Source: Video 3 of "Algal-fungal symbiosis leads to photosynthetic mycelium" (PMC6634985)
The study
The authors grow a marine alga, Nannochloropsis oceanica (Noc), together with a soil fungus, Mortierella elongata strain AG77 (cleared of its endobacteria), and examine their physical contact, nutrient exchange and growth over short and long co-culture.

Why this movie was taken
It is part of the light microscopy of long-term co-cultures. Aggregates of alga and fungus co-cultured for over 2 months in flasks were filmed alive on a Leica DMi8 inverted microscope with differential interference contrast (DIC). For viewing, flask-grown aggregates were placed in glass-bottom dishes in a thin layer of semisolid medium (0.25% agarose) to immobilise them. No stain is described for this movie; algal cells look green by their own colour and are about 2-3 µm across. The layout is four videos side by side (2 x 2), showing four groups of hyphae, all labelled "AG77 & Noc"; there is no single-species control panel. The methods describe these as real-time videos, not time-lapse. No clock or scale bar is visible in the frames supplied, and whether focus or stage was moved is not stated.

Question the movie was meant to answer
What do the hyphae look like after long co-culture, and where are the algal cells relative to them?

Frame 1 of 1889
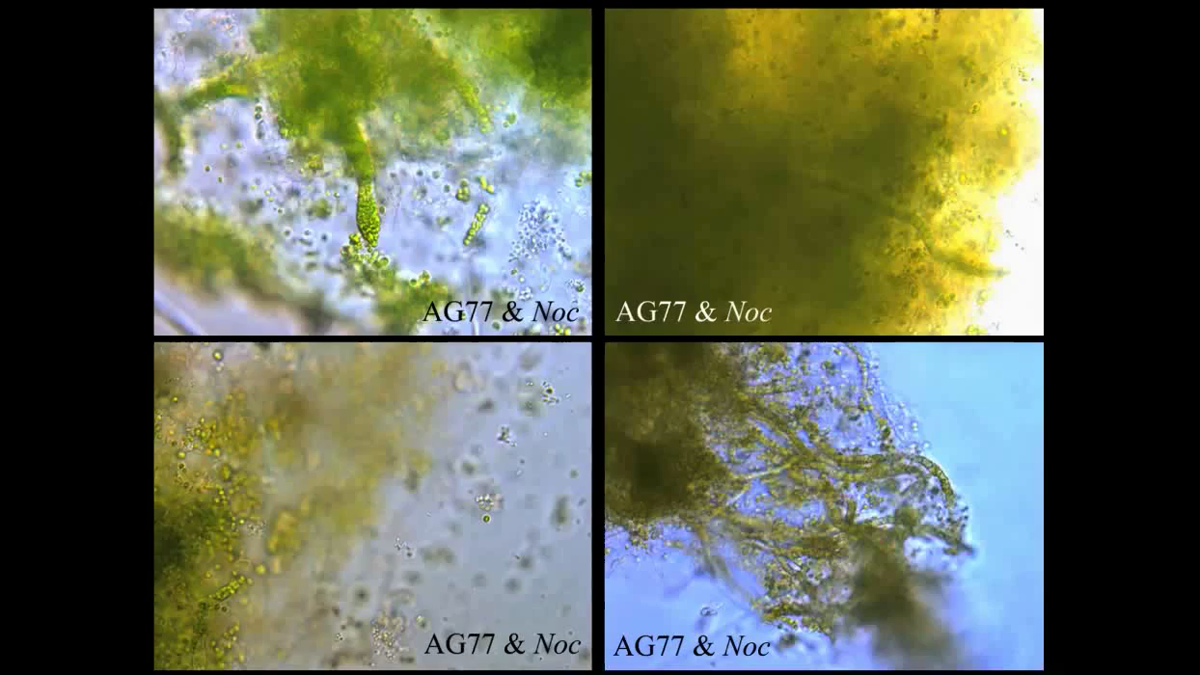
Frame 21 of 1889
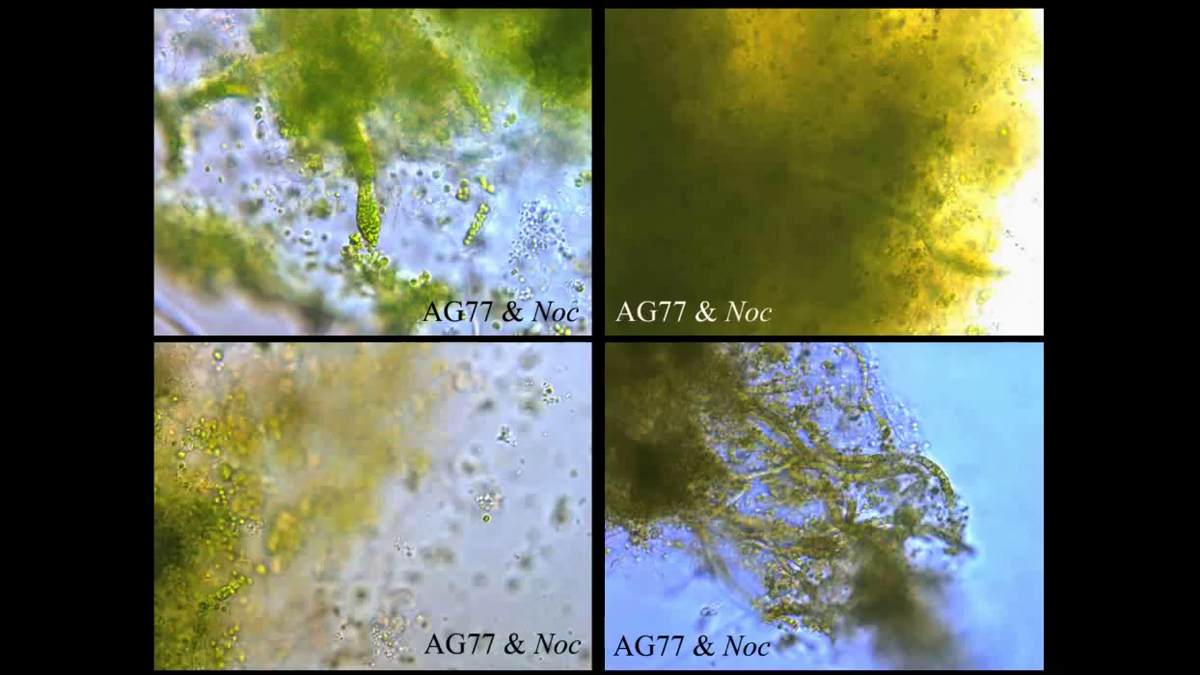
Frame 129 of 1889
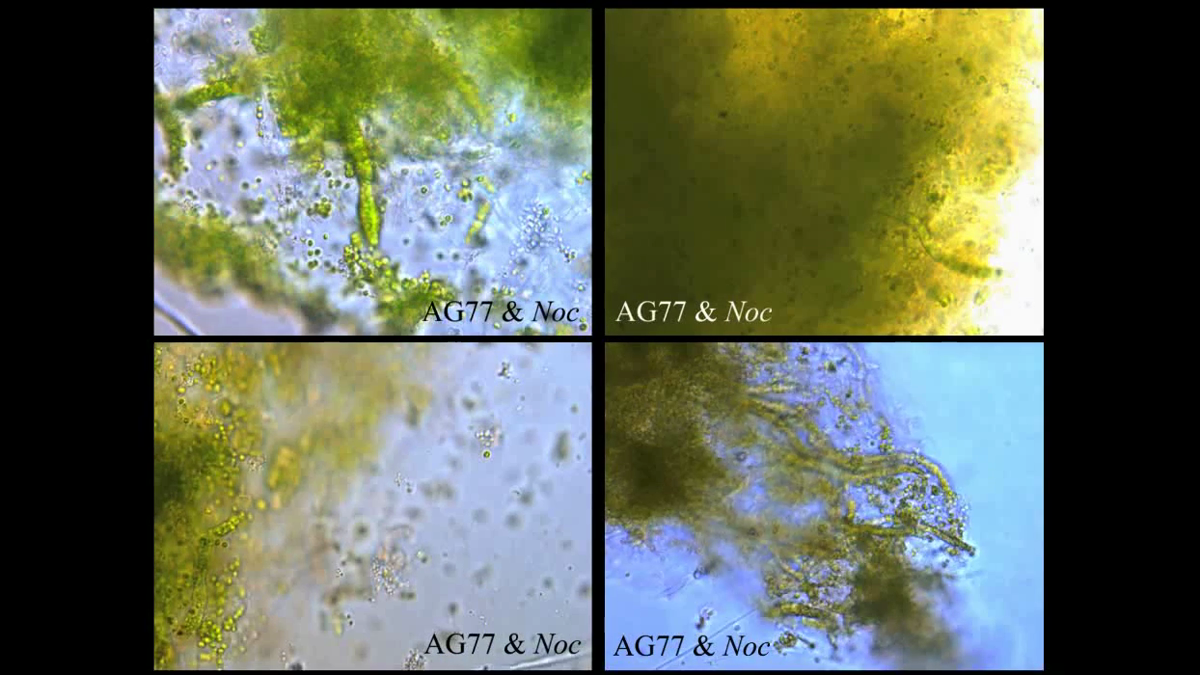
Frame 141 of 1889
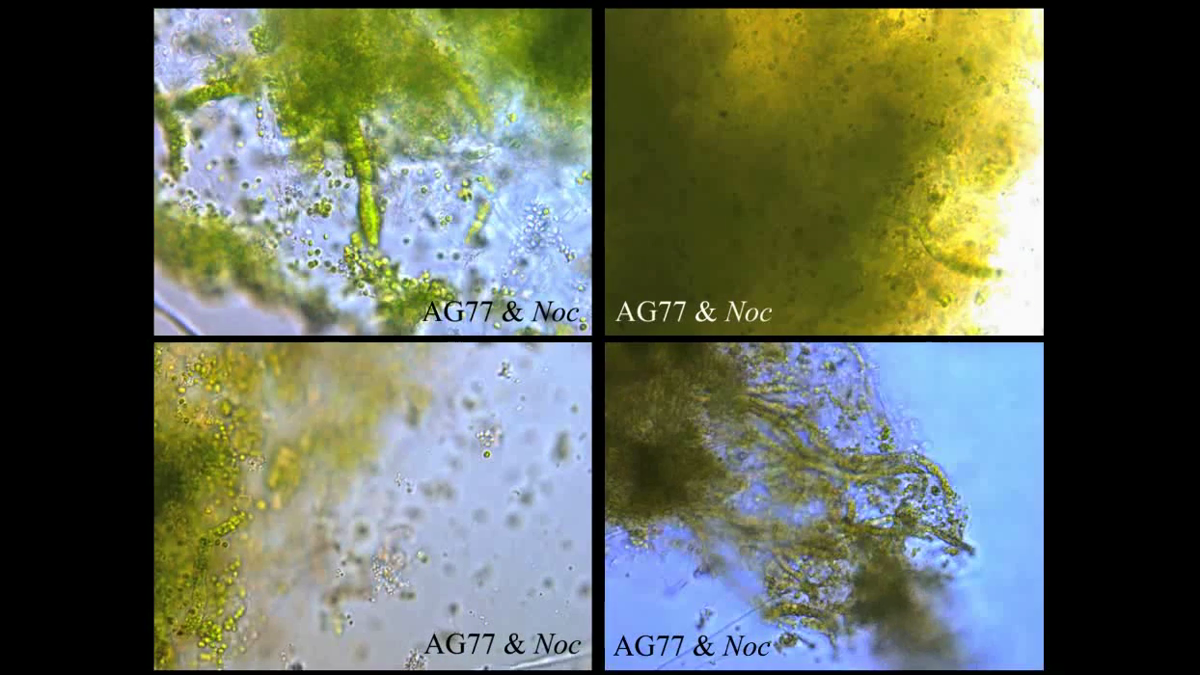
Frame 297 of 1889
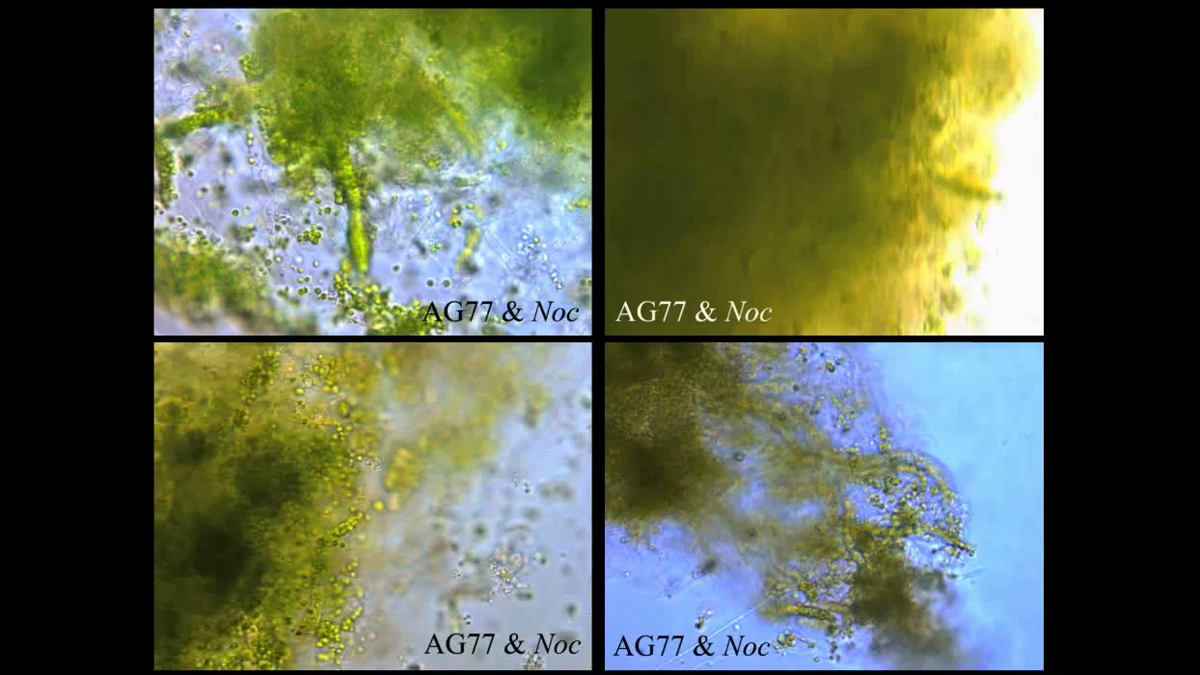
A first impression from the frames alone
Hyphal end swollen and packed with algal-sized bodies, with a crowd of algae just outside it. Seen: the hypha widens to about three algal diameters and is filled with round pigmented bodies inside a fairly smooth outline (clear at 1, 473-508, 769-812). Algae just beyond the end bulge out singly. The body pattern blurs to a smooth column and returns inside the same outline as focus changes. Inference: a hyphal end with packed cells inside and a crowd outside could be an entry point, a burst and leaking end, or a place where internal algal division has stretched the wall. Real-time footage cannot order these events.

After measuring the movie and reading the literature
Swollen hyphal tip packed with algae: already published
One fungal thread, out of six readable green ends in this movie, finishes in a club about 12 µm wide that looks packed with green algae with more algae just outside, and the authors already print what appears to be this same tip as Figure 4D and already propose the hyphal tip as the algae's entry point.

Two tests that would settle this finding cannot be run on the material: a wall stain or section of this tip, and days of time-lapse on it. What follows is about shape.

In the first of four groups, a green fungal thread leaves a dense algal mass and ends in a club. The club is real: a template from frame 473 finds it again at 0.91-0.99 between frames 1 and 965. Its grain vanishes and returns with focus, sharpness going from 19 to 8, to 17, to 8 and back to 16.6, so the smooth-column phase is optical.

By the paper's scale bar the belly is about 12 µm wide and the stalk 7 µm. Free algae are about 2.5-3 µm (scale inferred), so the club is four to five algae wide, not three. Grains inside are 4.1-5.4 px apart, at the fine end of an imperfect control set of algal masses (4.1-6.5 px) and overlapping a filled neighbour (4.6-7.1 px). Algae are therefore likely, not proved.

The club is one of six green ends I could read; the other five are not swollen. Being filled does not by itself make a club, which weakens the idea that dividing algae stretched it. A dense crowd lies outside this end only, and it runs into a neighbouring bank of algae, so it may be there by chance. No cell is seen to enter or leave.

The simplest account is a hyphal end holding many algae (about 80%). Electron micrographs of other hyphae show algae inside the fungal wall. Internal multiplication as the cause of the width is only about 45%; a tip that was wide beforehand is a fair rival. A leaking end is not excluded, though the rim appears to curve round most of the apex in the printed still.

The finding is already in print. Figure 4D appears, by eye, to be this same tip, captioned as holding algae. Supplement 4 describes clavate enlargements with algal aggregates at tips, though supplement 3 uses 'clavate' for algae around the hypha. The text reports crowding before internalisation, more algae inside over time, division inside, a tip-entry hypothesis and an entry stage not captured by TEM. In the frames viewed, 0 of 4 other movies show such a swelling.

What stays open is narrow: why this one end is wide, and whether such an end opens. AG77 hyphae were given as under 2 µm in an earlier paper, but age and method differ. This movie cannot decide it.

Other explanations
1. Entry in progress. For: crowd at the tip; authors hypothesise tip entry. Against: nothing seen moving in; crowd present at 1 of 6 ends and continuous with an algal bank; authors did not capture entry by TEM. About 8%. Untested as the past route.
2. Burst or leaking end. For: small body touching the apex, loose algae beyond; mycelium was blended at set-up. Against: rim appears to curve round most of the apex in Figure 4D; no cell seen leaving. About 10%; apex not resolved.
3. Swelling that came first (a naturally wide or terminal swollen fungal cell later filled). For: only 1 of 6 ends is swollen although others are filled. Against: no empty swollen end seen in the frames I viewed. About 25% as the cause of the width.
4. Outside coat or bundle of hyphae. For: grains overlap in depth, no stain. Against: smooth outline, one body through focus. About 8%.
5. Fungal granules or lipid tinted green. For: fine grain. Against: strong green, grain overlaps algal masses; the source describes lipid as blue-green/grey. About 8%.
6. Focus or compression artefact. Against: returns at matched focus and appears in the printed still. Under 2%.
These overlap and do not sum to one.

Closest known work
PMC6634985 (opened): nearest, the source itself; same organisms, apparently the same tip, same tip-crowd finding and tip-entry hypothesis. Left as new: only the question of stretching or bursting, which is untested.
PMC6634964 (opened): eLife Insight on it; algae contact the hypha, then enter and turn it green.
PMC6013958 (opened, passages): same pair, algae on the hyphal surface; gives AG77 hyphae as under 2 µm, against 7-12 µm here, with different age and method.
Geosiphon-Nostoc bladder: known here only through PMC6634985; primary papers not opened (searches 18 and 37 returned none).

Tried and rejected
- First grain spacing gave 4.1-4.5 px in most sharp frames against 6.0-6.7 px in the branch, suggesting contents finer than algae. With more frames and controls the ranges overlap, so I do not claim they are not algae; the fine-end bias remains.
- Control windows in a check were chosen automatically and some fall on the tile below or on a hypha, so that control is imperfect.
- Greenness width below row 260 includes the outer crowd and was ignored.
- Template match after frame 965 jumped to another hypha (0.62-0.63); not used.
- End count went against swelling being general: 1 of 6.
- No entry or release seen, but the clip is real time and cells were not tracked.

